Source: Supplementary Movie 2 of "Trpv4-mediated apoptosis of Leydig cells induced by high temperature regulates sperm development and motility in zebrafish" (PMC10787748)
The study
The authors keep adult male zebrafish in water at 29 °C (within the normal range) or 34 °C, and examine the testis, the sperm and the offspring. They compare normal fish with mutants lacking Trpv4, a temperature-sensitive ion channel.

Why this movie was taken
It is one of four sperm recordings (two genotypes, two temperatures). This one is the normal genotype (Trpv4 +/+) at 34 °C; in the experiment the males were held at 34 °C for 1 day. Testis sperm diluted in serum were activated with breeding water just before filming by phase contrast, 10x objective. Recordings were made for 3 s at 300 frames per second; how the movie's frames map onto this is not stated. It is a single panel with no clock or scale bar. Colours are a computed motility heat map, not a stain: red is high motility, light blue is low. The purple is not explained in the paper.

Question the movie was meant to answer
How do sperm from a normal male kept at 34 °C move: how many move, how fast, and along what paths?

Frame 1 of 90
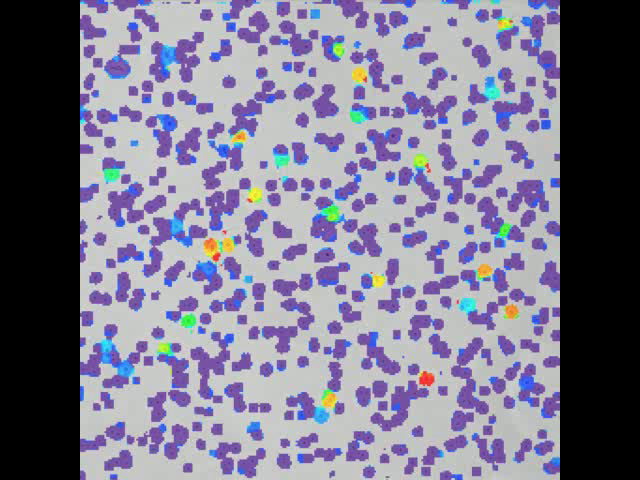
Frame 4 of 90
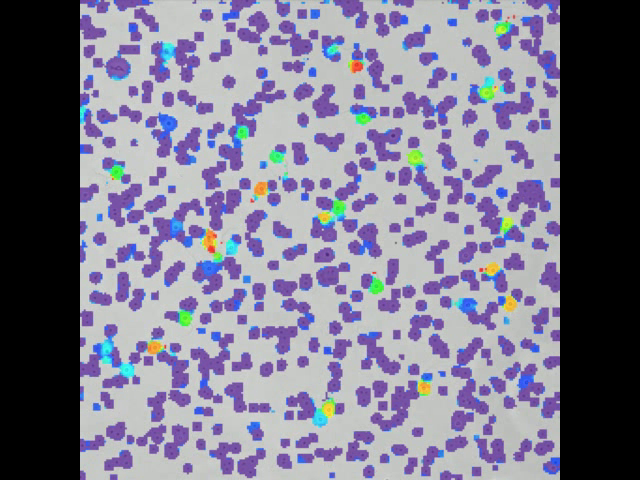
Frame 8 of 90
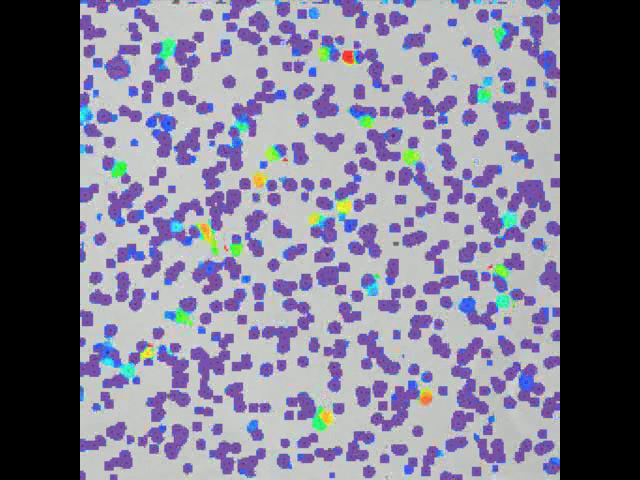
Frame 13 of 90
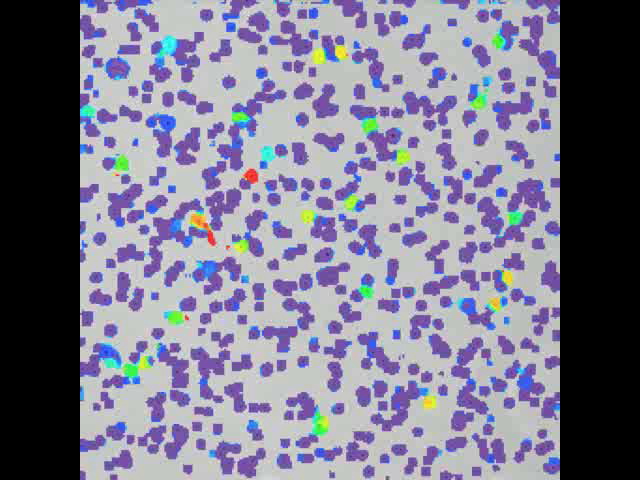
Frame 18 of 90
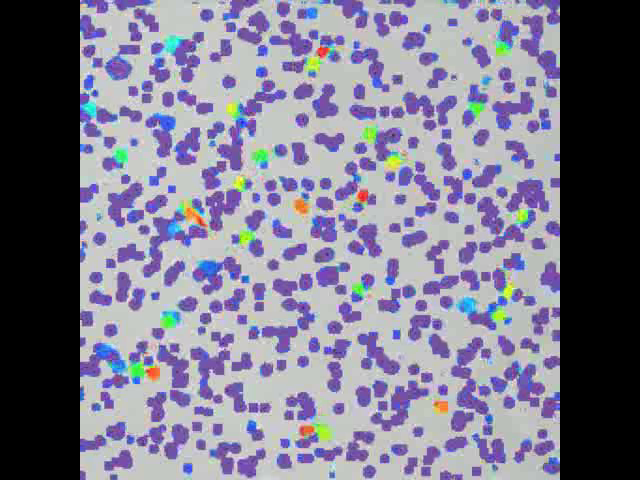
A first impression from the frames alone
Circling is the dominant path of normal-genotype sperm after a day at 34 °C. Seen: of 28 swimmers followed, 17 closed at least one full turn, six turned half a circle or more, and five ran nearly straight. Each mostly kept one turning sense, including in open spaces. By the earlier comparison, the three companion recordings, including the mutant at 34 °C, have mostly straighter paths. Known: raised flagellar calcium increases path curvature in zebrafish sperm (PMC4749565), and Trpv4 passes calcium. Inference: warmth acting through Trpv4 may leave or put more calcium in the flagellum, so cells spend their thrust on turning instead of progress. One field per condition cannot show this. Time since water was added, depth relative to the glass, or this male could also explain it.

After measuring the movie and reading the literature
Sperm from a heat-exposed zebrafish male circle
In this recording from a normal male kept a day at 34 °C, about 70% of tracked moving sperm turned in tight circles or arcs; the paper already reports this, and neither its cause nor its separation from slower swimming is settled.

The cause of the circling cannot be tested in these movies: there is one field per condition, and delay after activation, depth and calcium are unknown. The circling itself is real. In this recording from a normal male kept a day at 34 °C, 22 of 31 track pieces turn faster than 6° per image, and 13 close a full turn. About 20 closed or nearly closed rings are visible without tracking. The stage did not move, and the 45 distinct images were separated from their duplicates first.

In the companions, tight turning is the minority: 3 of 20 pieces in the normal 29 °C movie, 9 of 82 in the 29 °C mutant and 12 of 51 in the 34 °C mutant. Counting only cells present at one instant gives the same order: 19 of 27, 1 of 10, 7 of 58, 5 of 28.

Is this only slow swimming? Partly open. At matched speed, 18 of 21 pieces turn tightly here, against 6 of 55 in the 29 °C mutant and 8 of 19 in the 34 °C mutant. But only 3 normal 29 °C pieces are slow enough to compare. Among the slowest cells the 34 °C mutant looks the same (4 of 6 against 9 of 13), and in that movie slower sperm turn more.

The paper already says it: heated normal males gave 'small circular trajectories', mutants did not. Fig. 4b appears to show this same recording, with about 11 traces drawn, so movie and figure are not independent. A second drawn set, Fig. 4e, shows circling after 34 °C, and also many loops at 29 °C.

The first reader proposed that warmth opens Trpv4 in the sperm and raises flagellar calcium. Calcium does tighten zebrafish sperm paths. Yet isolated sperm warmed for 20 minutes at 34 or 40 °C keep mostly long paths and normal speed, and added 20β-S steroid straightens some paths. This favours a change in the testis environment, the authors' view. Their chain has gaps: the steroid was undetectable and the enzyme's loss is significant only at 3 days.

The strongest rival is timing. Normal zebrafish sperm make circular tracks 5-15 s after activation and larger ones later, and the delay here is not stated in seconds.

Verdict: a confirmed observation, already in the source paper. The sperm-calcium explanation is not supported. Only the numbers are added, and the idea that turning is separate from speed remains a weak lead.

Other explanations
1. Time since activation, about 30%, alone or added. PMC8229466: most zebrafish sperm make circular tracks of about 60 µm at 5-15 s, larger circles from 15 s. For: circling is a normal early phase; delay is only 'immediately prior'; 29 °C loops in Fig. 4e. Against: wild-type 34 °C circling recurs in a second drawn set. Untested: turning is steady over the clip, but 3 s is too short.
2. Slow swimming itself, about 10%. For: Movie 4's slower sperm turn more, and at 2-3 px/image Movies 2 and 4 match (9 of 13, 4 of 6); Movie 1 has only 3 cells slow enough to compare. Against: slow sperm in Movie 3 are straight (6 of 55 turn tightly, against 18 of 21).
3. Swimming close to the glass, about 10%. Surface circling is established knowledge; depth is unknown. Against, weakly: no clear single turning sense (15 and 7).
4. Warmth opening Trpv4 in sperm and raising flagellar calcium (the reader's idea), about 5%. For: calcium release raises path curvature in zebrafish sperm; human sperm have a warm-activated TRPV4 conductance. Against: isolated sperm warmed for 20 min keep mostly long paths and speed; the paper places Trpv4 action in Leydig cells. Untested: longer warming, sperm Trpv4, calcium.
5. Tracking or display artefact, under 2%: rings visible without tracking.

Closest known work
Nearest: PMC10787748 (source, opened), which reports this circling, apparently from this recording. Left as new: only counts, turn rates and an incomplete speed-matched comparison.
PMC8229466 (opened, matching passages): normal zebrafish sperm circle (about 60 µm tracks) at 5-15 s after activation, then make larger circles. Same: circling zebrafish sperm. Different: no heated males or Trpv4.
PMC4749565 (opened, matching passages): released calcium raises zebrafish sperm path curvature; unstimulated paths have low curvature. Different: no temperature or Trpv4 test.
PMC6051745 (opened, matching passages): TRPV4 as the warm-activated conductance of human sperm. Different species; no path curvature in the passages read.
PMC11335209, PMC9603624 (abstracts only, not opened): Trpv4 and ion channels in marine fish sperm.

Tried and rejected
Stage drift: none, injected shift recovered. Duplicate frames removed. Unequal track length: full-turn counts not relied on; counts at one instant agree. Threshold choice: 4, 6 and 8°/image agree in direction. Single turning sense: not significant. Change within the clip: none seen. My earlier claim that slow speed is rejected as a cause was withdrawn after the whole-piece test.

